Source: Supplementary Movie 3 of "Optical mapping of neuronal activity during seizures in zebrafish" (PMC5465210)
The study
The authors use a fluorescent calcium sensor to record brain activity in living zebrafish larvae treated with pentylenetetrazole (PTZ), a drug used to induce seizures, and compare brain signals with movement at several PTZ doses.

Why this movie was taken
It belongs to a set recording brain activity and tail movement together in control water, 1 mM and 15 mM PTZ; this one is the 1 mM condition. The larva is 4 days old, Tg(elavl3:GCaMP6s), with GCaMP6s in all neurons, including brain and spinal cord (shown in grey; brighter when calcium rises). The head is held in agarose, the tail is free, and no paralysing agent is used. The single panel shows the whole larva, head at the top, by wide-field fluorescence. Whole-larva recordings were made at 33 frames per second with 5 ms exposure. The movie covers 1 min 36 s; no clock or scale bar is visible in the two frames seen, and the playback speed is not stated.

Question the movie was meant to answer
At this PTZ dose, does the tail move, how and how often, and does brain fluorescence change with or without tail movement?

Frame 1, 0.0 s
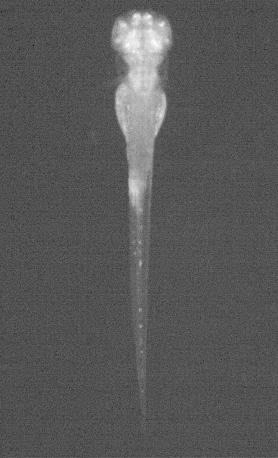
The 4-day larva is a motor system with its command and output stages in view together: the brain sends descending drive, largely through hindbrain reticulospinal neurons, to spinal circuits whose motor neurons contract the trunk muscle. In normal swimming, excitation runs down each side of the cord while glycinergic commissural neurons silence the other side, giving short bouts of alternating bends separated by rest. GABA restrains excitation, mainly in the brain. PTZ blocks GABA-A receptors, so recurrent excitation can spread and synchronise; the test is whether 1 mM loosens that brake enough to change brain calcium, tail movement or both. GCaMP6s reports calcium entering active neurons, but it decays over a second or more, so brain signal can outlast the movement that accompanies it.

The tail is now straight and sharply resolved to near its tip, so the larva is not bending. The brain is brightest, as expected where labelled neurons are densest, and looks roughly symmetric, but one frame cannot separate resting fluorescence from activity. The cord is much dimmer. Scattered bright points along the tail may be single neurons or pigment cells, and the one-sided patch near the end of the gut is probably gut autofluorescence rather than neural firing.

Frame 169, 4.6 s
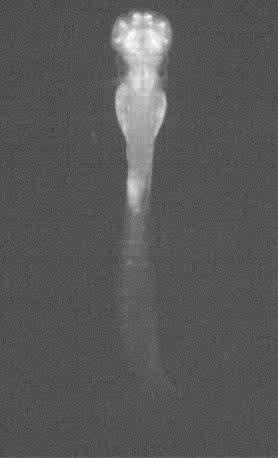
The larva breaks a rest of just over four seconds with a rapid tail movement, so its spinal motor circuits have now been recruited. The tail stays straight through 3.8 s, leans slightly away from the gut-patch side from about 3.9 s and is beating by 4.5 s. Bending starts just behind the gut and widens toward the tip, while the held head and anterior trunk barely shift. The mid-tail is displaced to one side as the tip curves to the other, which suggests a bending wave travelling tailward as segments contract in sequence. A single smeared frame cannot establish left-right alternation, and the tail's dimming is motion smear, not falling calcium.

The hindbrain is already becoming active. Its GCaMP6s signal starts to rise at about 4.1 s, first along a strip beside the midline on the side toward which the tail leans, and is roughly 4% above rest by 4.6 s; the midbrain rises with it. Because the sensor lags firing, hindbrain neurons were probably active by the time beating began, as a descending command should be. The rise is small and regional, so a spontaneous swim bout remains as plausible as a PTZ effect. The tail's bright points held steady during rest, favouring a static source over bursting neurons.

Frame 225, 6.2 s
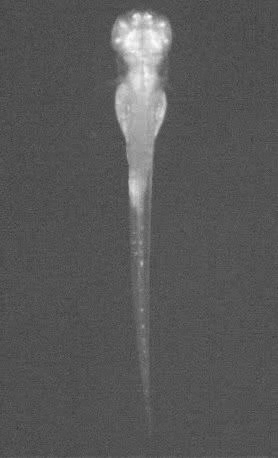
The larva sustains rhythmic swimming and then stops, so its spinal circuits stayed engaged for about 1.5 s before the drive ended. Through 5.9 s the tail is a broad smear reaching both sides of the midline, with the tip trailing to one side, then the other. This now supports left-right alternation over a one-sided spasm, though beat frequency cannot be read because each displayed frame may blend several exposures. By 6.1–6.2 s the tail is sharp and nearly straight, resting only slightly toward the side it leaned to before the bout.

In other work, larval bouts average 0.4–0.5 s (PMC10545542), and the control larva of this set makes tail movements shorter than about half a second. This longer bout could reflect prolonged descending drive under PTZ or a difference between animals. The hindbrain keeps brightening throughout, to roughly 7% above rest, most strongly along the midline strip away from the gut-patch side. The cerebellum, midbrain and trunk spinal cord rise with it, so the calcium signal spans both command and output stages. This is a graded, bout-linked rise rather than a large, synchronous discharge. The tail's bright points return at similar brightness, again favouring a static source.

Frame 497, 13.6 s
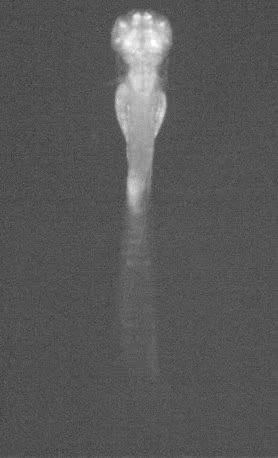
The larva starts a second swim bout between 13.3 and 13.5 s after a rest of about 7 s, so its motor circuits are switching between rest and rhythmic output. No twitch appears between the bouts; the slight tail lean left by the first one simply eases over a second or two. The bright points along the tail are now drawn out into crosswise bars and the tail smear has a faint edge on each side, as expected if segments swing both ways and linger at each turning point. This again favours alternating contraction, with commissural inhibition still working, over a tonic spasm.

The brain's bout-linked GCaMP6s signal outlasts the movement: the hindbrain peaks near 7 s and the cerebellum and midbrain near 7–8 s, then all fall back toward rest by about 12–13 s. The hindbrain loses half its rise in about 2.5 s, as expected for neurons clearing calcium after repeated firing. No hindbrain or midbrain rise precedes this new bout, so a much smaller or deeper group of command neurons could have started it, or the sensor is lagging.

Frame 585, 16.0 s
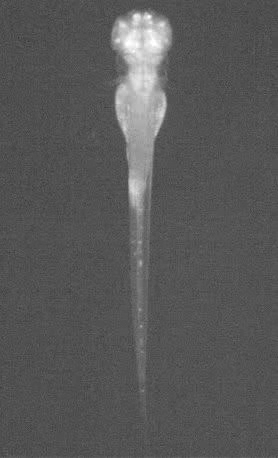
The larva keeps swimming for about 2.4 s, longer than its first bout, then stops abruptly. The tail smears to both sides through 15.8 s, with the bias shifting from side to side, and is sharp and straight by 16.0 s. Spinal circuits therefore sustain alternating output and shut off within about 0.2 s, without a held bend or residual twitching that would suggest tonic, seizure-like contraction.

The midbrain and hindbrain begin to brighten only at about 14.2–14.3 s, nearly a second after the tail starts, and climb to roughly 5–6% above rest by 16.0 s, while head structures hold their position. The trunk spinal cord brightens too, starting slightly earlier than the hindbrain. With a similar change after the first bout, this favours a real bout-linked GCaMP6s rise. Repeated firing in descending and other motor-related neurons, plus sensory feedback, could accumulate on the slow sensor. The midbrain rise is stronger on the gut-patch side, so recruitment is not uniform. It is too modest to suggest a massive synchronous discharge, and a visible rise after movement does not exclude an earlier, smaller command.

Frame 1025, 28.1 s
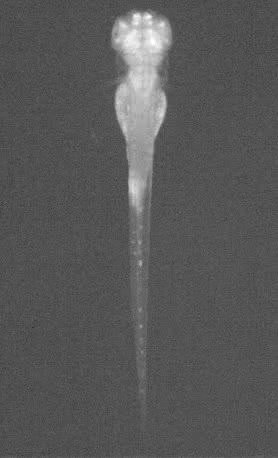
The larva has returned to rest, and its spinal motor circuits produce no swimming for about 12 s. The tail lies sharp throughout, without tremor. This pause is already longer than the one before the second bout, so bouts are irregularly spaced rather than driven by a steady rhythm. Around 27 s the tail leans very slightly toward the gut-patch side while the trunk spinal cord brightens by a small amount, which could be weak, sustained muscle tone below the threshold for swimming.

The hindbrain's bout-linked GCaMP6s signal peaks just after the tail stops and is largely gone by 20 s, fitting calcium clearance once firing ended. The midbrain does not simply decay: on the gut-patch side it brightens briefly near 18–19 s and again near 22 s with the tail still. These one-sided events show that brain activity need not be tied to movement. The larval tectum is known to generate spontaneous assemblies without sensory input (PMC6021757), so they need no PTZ explanation. None spreads through the brain, so remaining inhibition at 1 mM PTZ is probably still enough to contain local activity.

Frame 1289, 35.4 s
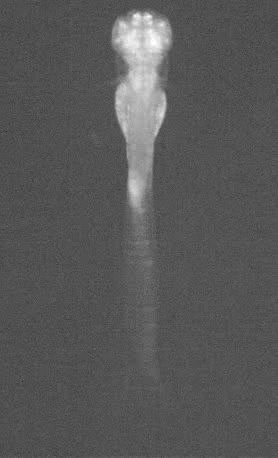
The larva starts a third observed swim bout between 35.1 and 35.3 s, its spinal circuits switching from silence to rapid output. From about 34.3 s the tail leans slightly toward the gut-patch side and the trunk spinal cord brightens a little, so weak output may precede the beating. The tail then smears across both sides of the midline from just behind the gut, where the earlier bouts also began. The bright points are again stretched into crosswise bars, supporting the same fast alternating pattern. The smear is denser toward one side, but a single moving frame cannot show whether the bends are unequal.

The rest lasted about 19 s, roughly two and a half times the previous pause. Such irregular starts fit intermittent descending commands, with or without PTZ raising excitability.

During this rest the midbrain brightens on the side away from the gut patch near 29–30 s, and the forebrain rises slightly to a peak near 32 s, both without tail beating. The hindbrain stays flat, and the forebrain is falling again by the time swimming starts. A slow, widespread recruitment before movement therefore looks unlikely, although a small group of command neurons could go undetected and the sensor may still be lagging.

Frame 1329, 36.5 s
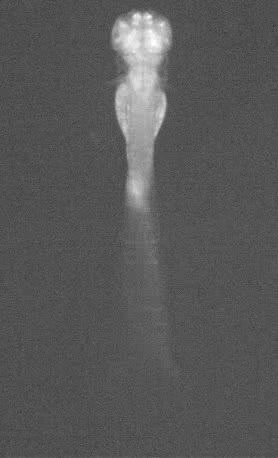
The larva keeps swimming, so its spinal circuits hold rhythmic output for at least 1.2 s and have not shut off. The tail smears at every sampled moment from 35.4 to 36.5 s, with its denser edge moving from one side to the other by about 36 s and back again. The one-sided bias at 35.4 s was therefore probably a sampled phase of the beat, not a persistently unequal bend.

The swings are not uniform: by 36.3 s the tail fans out more widely behind the gut, and at 36.5 s it leans clearly away from the gut patch. Stronger descending drive could recruit more motor neurons and deepen the bends, or add a turning component, though blended exposures could also vary the apparent width.

The trunk spinal cord starts to brighten within about half a second of the first beat, as repeatedly firing spinal neurons would on GCaMP6s. The hindbrain follows by about 36.2 s, but its rise is still below 2% at 36.5 s, and the midbrain does not change. Vigorous swimming is thus under way with calcium building first where the motor rhythm is made, and without a brain-wide discharge.

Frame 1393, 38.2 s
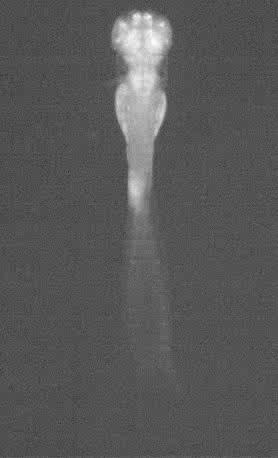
The larva is still in its third bout, now about 3 s long and the longest observed so far, so descending drive keeps the spinal rhythm generator engaged. The tail never comes to rest. Its denser edge changes sides repeatedly, and at 37.6 s the smear splits into two faint tips, one on each side, as expected if the tail slows at both turning points. The lean at 36.5 s was therefore probably a beat phase rather than the turn I suggested. Commissural inhibition, which is largely glycinergic and not PTZ's main target, is probably still keeping the two sides out of phase.

The hindbrain brightens steadily on both sides, to nearly 6% above rest by 38.2 s, and the cord continues to rise, while the midbrain stays flat. GCaMP6s is therefore accumulating in the hindbrain-to-cord part of the motor pathway rather than across the whole brain. No brain-wide surge accompanies this prolonged swimming. Stronger excitability under 1 mM PTZ could lengthen bouts, and the control larva of this set makes only brief movements, but one animal per condition cannot establish the cause.

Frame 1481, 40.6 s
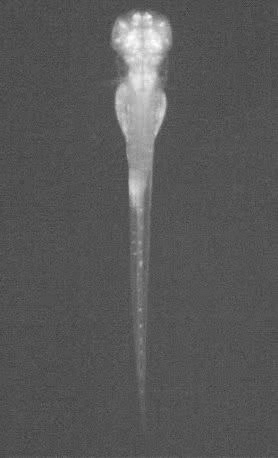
The larva ends its third bout between 40.4 and 40.5 s, after about 5.2 s of swimming, so descending drive held the spinal rhythm far longer than in either earlier bout. The tail smears through 40.4 s, its denser edge still changing sides, then lies sharp and straight. Swing width varies, narrowing at 38.6 and 39.8 s and broadening in between and again at 40.2 s. The motor output therefore does not fade steadily but stops within about 0.2 s, probably because the descending command ends. No held bend or tremor follows, so excitation does not outlast the bout as tonic or clonic contraction.

The hindbrain has climbed to about 9% above rest, its largest rise so far, and the cord and cerebellum are also higher, which fits GCaMP6s accumulating bout-related firing. The midbrain, flat during the swimming, starts to brighten only as the tail stops. Its neurons may be responding to the end of movement or to feedback rather than driving the rhythm. The longest bout thus brings the largest hindbrain signal so far, but the first, shortest bout gave a larger rise than the second, so duration alone does not set it.

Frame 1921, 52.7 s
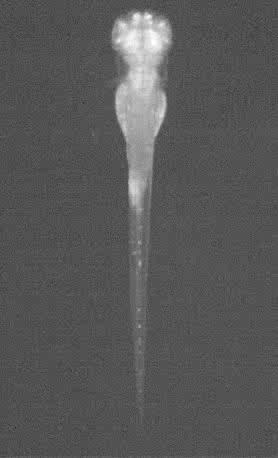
The larva is at rest again, and its spinal circuits produce no swimming for about 12 s after its longest bout so far. The tail stays straight, with no tremor, so prolonged activity has not tipped the motor system into visible repetitive after-discharges. From about 52.2 s the tail bends very slightly toward the gut-patch side and holds there, too small to count as a bout.

The hindbrain and cerebellum peak at about 41 s, then fall; the hindbrain loses half its rise in about 2 s and is near rest by 48 s, while the forebrain changes little. This repeats the bout-linked GCaMP6s decay expected as neurons clear calcium. The midbrain also acts on its own: the side away from the gut patch brightens from 45 to 46 s with the tail still. As the tail leans at 52.2 s, a strip beside the hindbrain midline on the same side, toward the gut patch, starts to brighten. That pairing suggests a weak one-sided descending command, such as a postural or turning drive, rather than passive settling. Neither event spreads through the brain, so remaining GABA-A inhibition at 1 mM PTZ is probably still containing recurrent excitation.

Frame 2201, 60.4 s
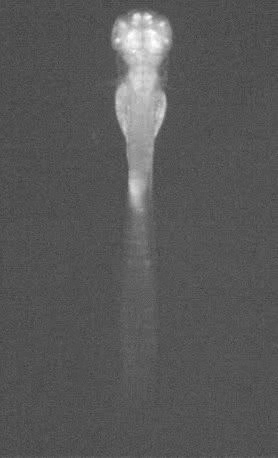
The larva starts a fourth observed swim bout between 60.1 and 60.3 s, its spinal circuits going from silence to rapid output. The tail is sharp through 60.1 s, then smears to both sides of the midline from just behind the gut, with faint edges on each side by 60.4 s. This is the same pattern as in earlier bouts and again favours left-right alternation over a held, one-sided contraction.

The rest lasted about 20 s, close to the pause before the third bout, although that bout was much longer than the second. Bout length therefore does not obviously set the following rest. Before swimming, the tail's slight lean toward the gut-patch side persists while the matching hindbrain strip stays bright, strongest near 54–55 s and fading over the following seconds. Light and dark areas at the eye margins also change as it begins, so a gaze shift may be part of the same event. In other work a self-oscillating hindbrain population paces gaze shifts and biases swim direction (PMC5608914), which could link these changes here.

The hindbrain does not build up just before movement and shows no surge at 60.4 s; the midbrain rises only slightly. A small descending command could start swimming without widespread synchrony, while the slow sensor may still be lagging.

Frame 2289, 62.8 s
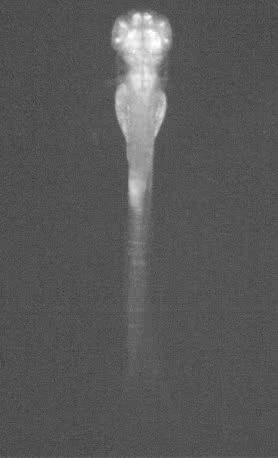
The larva keeps swimming for at least 2.4 s of movie time, and its hindbrain and midbrain now become more active while the tail is still moving. GCaMP6s signal in both regions is moderately higher at 62.8 s than at 60.4 s, most clearly in the hindbrain and one side of the midbrain, while the held head stays in place. The rise follows the first visible movement, so it probably reflects accumulated firing in descending and other motor-related neurons plus sensory feedback, though sensor lag could hide an earlier start. It remains well short of a massive brain-wide discharge.

The tail's denser edge changes sides, and two faint tips appear at 61.2, 61.6 and 62.4 s, again supporting left-right alternation. Swings widen through the middle of the bout, then narrow by 62.8 s without the tail becoming sharp. Descending drive may be weakening, but the third bout also narrowed and recovered, so this need not mark its end.

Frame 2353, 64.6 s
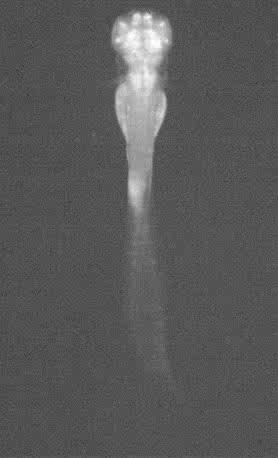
The larva keeps its fourth bout going, now at least 4.2 s long, so descending drive still holds the spinal rhythm generator on. The narrowing at 62.8 s did not mark the bout's end: by 63.1 s the tail fans out widely again from just behind the gut, with faint edges on both sides at 63.7 and 64.0 s. It narrows at 64.3 s and broadens by 64.6 s, with the tip trailing to one side. This waxing and waning, also seen in the third bout, could reflect changing numbers of recruited motor neurons, although blended exposures sampled at different beat phases could contribute. The tail still reaches both sides, so left-right alternation probably persists without a tonic bend.

The hindbrain is still brightening but more slowly, gaining about 2% as it nears 11% above rest, mostly on the side away from the gut patch; the cerebellum gains slightly more and the midbrain is nearly flat. Calcium entry and clearance in the hindbrain are probably approaching balance while swimming continues. The signal is levelling off rather than accelerating into a brain-wide discharge, as might be expected if recurrent excitation had escaped its remaining inhibition.

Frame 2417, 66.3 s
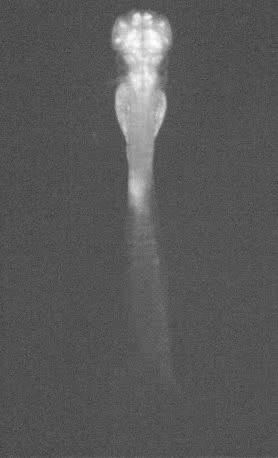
The larva is still in its fourth bout, now at least 5.9 s long and the longest observed, so descending drive has not released the spinal rhythm generator. The tail leans away from the gut-patch side at 64.9 and 65.2 s, narrows close to the midline at 65.5 s, then fans to both sides at 65.8 and 66.0 s. Bending therefore stays rhythmic, and the lean, which returns at 66.3 s, is more likely a sampled beat phase than a held contraction. The brief narrowing again failed to predict the end of a bout, so swing width is a poor guide to when the command will stop.

The hindbrain has now reached a plateau at about 11% above rest, while activity spreads a little forward: the cerebellum keeps rising and, from about 65.5 s, the forebrain brightens by about 3%, the first clear forebrain rise during a bout. The midbrain gains only slightly. Prolonged motor output may be recruiting more of the brain through feedback or arousal, but the change is graded, unlike an abrupt synchronous discharge. Bouts three and four both outlasted the first two, which could reflect growing excitability under PTZ, but four bouts in one animal cannot show it.

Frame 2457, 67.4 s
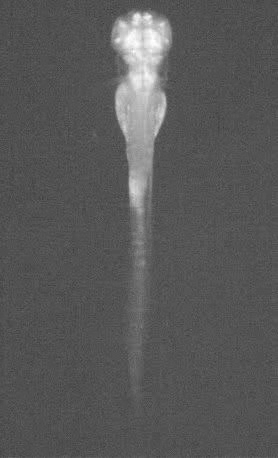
The larva extends its fourth bout to at least 7 s, but its swings have become much smaller by the end, so the spinal rhythm generator is still engaged with weaker output or close to being released. The lean at 66.3 s reverses by 66.5 s and returns at 66.9 s, confirming a beat phase rather than a held bend. The tail then fans to both sides at 67.1 s and narrows through 67.2 s to a nearly straight strip at 67.4 s. It is still blurred there, with the bright points drawn into short bars, so contraction has probably not fully stopped. Fewer recruited motor neurons would shrink the bends this way, but similar narrowing was followed by wider swings earlier in this bout.

The hindbrain and cerebellum hold their plateau and the forebrain keeps its modest rise; only the midbrain on the gut-patch side gains slightly. Forebrain, midbrain and hindbrain are thus all somewhat elevated, but at different times and by different amounts. That graded pattern argues against the abrupt, brain-wide synchrony reported for seizures at 10 mM PTZ (PMC6424556).

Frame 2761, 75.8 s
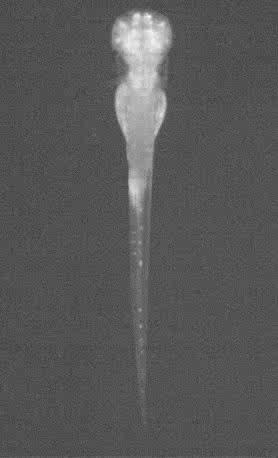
The larva ends its fourth bout between 67.4 and 67.6 s, so descending drive releases the spinal rhythm generator after about 7 s of swimming. The tail is then sharp at every sampled moment, so the small swings at 67.4 s were the bout winding down, unlike the third bout's abrupt stop. A very slight lean away from the gut-patch side eases within about a second, and no tremor follows, so even the longest bout leaves no visible motor after-discharge.

The midbrain on the side away from the gut patch brightens further just after the tail stops, peaking near 69 s, when the hindbrain and cord are already falling. It may be responding to the end of movement, or be active on its own. Every region then dims: the hindbrain loses half its rise in about 4 s, and by 75.8 s the midbrain is darker than before the bout, while the forebrain too is lower. Skin over the yolk stays steady, so this is not an overall brightness change. The drop below the earlier level suggests that the midbrain has become quieter than before the bout, perhaps through post-activity inhibition or fatigue, not just cleared its bout-linked calcium.

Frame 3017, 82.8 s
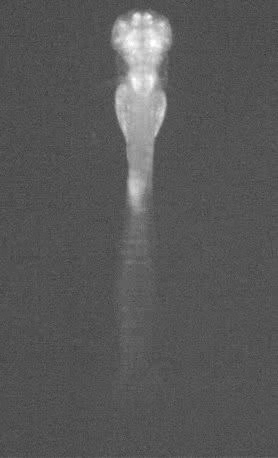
The larva starts a fifth observed swim bout between 82.5 and 82.7 s, and this time its brain is visibly active first. GCaMP6s signal begins to rise at about 82.1–82.2 s in paired patches at the caudal hindbrain and on both sides of the midbrain; by 82.5 s the hindbrain is already about 6% above rest with the tail still sharp and straight. The tail is first blurred at 82.7 s, so the calcium rise leads visible movement by about 0.4 s. The forebrain changes much less and the head stays in place. The bilateral caudal patches probably include descending and premotor neurons, though haze hides individual cells. A lead this long suggests activity that built up across many neurons before the spinal rhythm was released, or a bilateral sensory or arousal-like event that then triggered swimming.

The tail smears to both sides and its bright points become crosswise bars, so alternating swimming again looks likelier than tonic contraction. The preceding rest lasted about 15 s, shorter than the previous two. For its last few seconds the midbrain was at its dimmest level of the movie so far, so this activation also starts from an unusually quiet state.

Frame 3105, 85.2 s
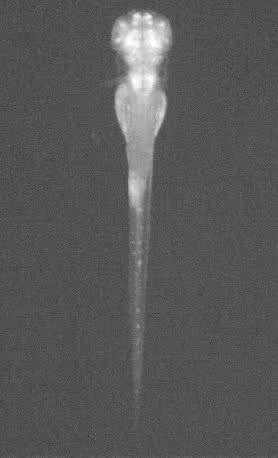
The larva ends its fifth bout between 85.0 and 85.2 s, so descending drive held the spinal rhythm generator for about 2.4 s. The tail leans away from the gut-patch side at 83.6 s, swings back by 84.0 s and shows faint edges on both sides at 84.4 s, supporting alternation again. Its swings narrow from about 84.7 s, then it lies sharp by 85.2 s, displaced slightly toward the gut-patch side. This is a short winding-down, more like the fourth bout's end than the third's abrupt stop, and no tremor follows.

The caudal hindbrain climbs quickly to about 19% above rest by 84.2 s, its largest rise in the movie so far, and has begun to level off and fall slightly before the tail stops. The midbrain peaks nearer 85 s at about 11%, while the forebrain changes little. In the earlier bouts hindbrain signal kept rising or held until swimming ended; here the strongest firing probably came at or before the start and then eased. This bout is much shorter than bouts three and four yet has the stronger brain signal, which weakens my suggestion at 66.3 s of steadily growing bout length and shows that brain calcium does not simply follow swimming duration. It has not become a generalised discharge.

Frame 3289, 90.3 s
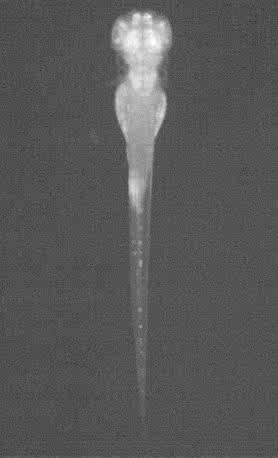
The larva is at rest and its hindbrain is recovering from the fifth bout, with calcium probably being pumped out of neurons that fired during swimming. The paired caudal hindbrain patches fade steadily from 85.2 to 90.3 s, half the rise being lost within about 3 s of its peak, and the trunk cord fades faster. The forebrain and gut patch change little, and that regional selectivity makes bleaching or an overall brightness shift unlikely. A decline over several seconds fits GCaMP6s decay after accumulated firing, perhaps slowed by some continued activity, since the hindbrain is still a little above its pre-bout level at 90.3 s.

The midbrain recovers unevenly: the side away from the gut patch fades, while the gut-patch side brightens briefly near 88 s with the tail still, a local event rather than part of the decay. The tail shows no swimming. Its slight deflection toward the gut-patch side is mostly gone by about 86 s, probably through muscle relaxation and elastic recoil rather than a new contraction. Neither a motor after-discharge nor a brain-wide surge follows, so even this strongest regional activation subsides at 1 mM PTZ, probably because enough inhibition remains.

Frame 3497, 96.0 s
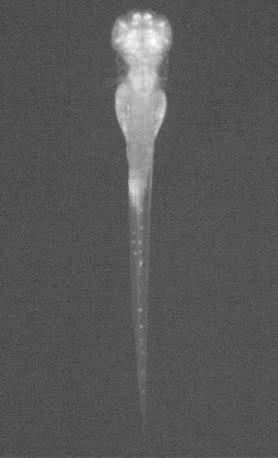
The larva stays at rest to the end of the movie, its spinal circuits producing no swimming for nearly 11 s after the fifth bout. The tail remains sharp and essentially straight. The brain is not silent, however: the midbrain brightens from about 91 to 93 s, mainly on the gut-patch side, and then dims again without any tail movement. This resembles the one-sided midbrain events in earlier rests and fits spontaneous local activity. The hindbrain finishes its slow return toward rest, and the trunk cord rises very slightly in the last second or two without swimming.

Across the movie, this larva made five observed bouts, irregularly spaced and lasting about 1.5, 2.4, 5.2, 7 and 2.4 s, all consistent with left-right alternation. Hindbrain, midbrain and cord signal rose with every bout, most strongly in the fifth, and the hindbrain and cord returned toward rest afterward, while the midbrain also showed activity of its own. At 1 mM PTZ, remaining inhibition is probably still preventing brain-wide synchrony and tonic contraction. The control larva of this set makes more frequent but much shorter movements, so PTZ may have lengthened swimming, although one larva per condition cannot prove it.

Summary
The brain of this larva sends intermittent descending commands, probably through hindbrain reticulospinal neurons. Spinal circuits turn them into side-to-side tail bending, with left-right alternation probably kept by mainly glycinergic inhibition. PTZ blocks GABA-A receptors and so weakens restraint on recurrent excitation. The larva rested with a nearly straight tail, then swam in five bouts: about 4.4–6.0, 13.4–15.9, 35.2–40.4, 60.2–67.5 and 82.6–85.1 s. The tail smeared to both sides of the midline, and no tonic bend or repetitive after-discharge followed. GCaMP6s rose with every bout in the hindbrain, cerebellum, midbrain and trunk spinal cord. The hindbrain rise was about 8, 6, 9, 11 and 19% above rest, and half of it was lost within about 2–4 s, probably as neurons cleared calcium. The forebrain joined clearly only late in the fourth bout. During rest the midbrain also brightened briefly, often on one side. Regional signals differed in timing and size, with no generalised discharge.

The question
The tail moves: five bouts in 96 s of real time, about 1.5 to 7 s long, consistent with alternating swimming. Brain fluorescence changes both with and without it. With movement, hindbrain and cord rise in all five bouts. In bouts two to four the hindbrain rise becomes visible about 0.8–1 s after the tail starts; in the first it appears at about the start (4.1–4.5 s), and in the fifth it leads by about 0.4 s (82.2 against 82.6 s). Without swimming, local midbrain rises occur near 22, 29, 46 and 92 s, and a small forebrain rise near 32 s. The control larva of this set makes at least 70 movements in 151 s, nearly all shorter than about half a second, while the 15 mM larva shows large brain rises with wide convulsive swings. At 1 mM, bouts are thus fewer and much longer than in that control, without generalising, but one larva per dose cannot prove a drug effect. Beat frequency remains unresolved because displayed frames blend tail positions.

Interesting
First, the fifth bout was recruited differently: paired caudal hindbrain patches and both sides of the midbrain rose before the tail moved, reached the largest signal of the movie and began to fall before swimming stopped, although the bout lasted only about 2.4 s. A bilateral sensory or arousal-like event, or a stronger burst of recurrent excitation, could explain this. Confidence is high for the order, low for the cause; light-sheet imaging with tail tracking across many bouts could test it.

Second, at about 52.2 s a strip on one side of the hindbrain brightened as the tail bent slightly toward the same side and the eye margins changed, without swimming. The opposite strip rose as the tail leaned the other way before the first bout. This might be a postural or gaze-linked command; in other work a self-oscillating hindbrain population paces gaze shifts and biases swim direction (PMC5608914). Confidence is moderate; eye tracking with single-cell imaging would show whether they belong together.

Third, the last three onset-to-onset intervals were about 22–25 s, despite unequal bout lengths; the first was 9 s. This might reflect a slow cycle of brain excitability or recovery. Confidence is low with so few intervals; hour-long recordings in control and PTZ larvae would show whether it repeats.

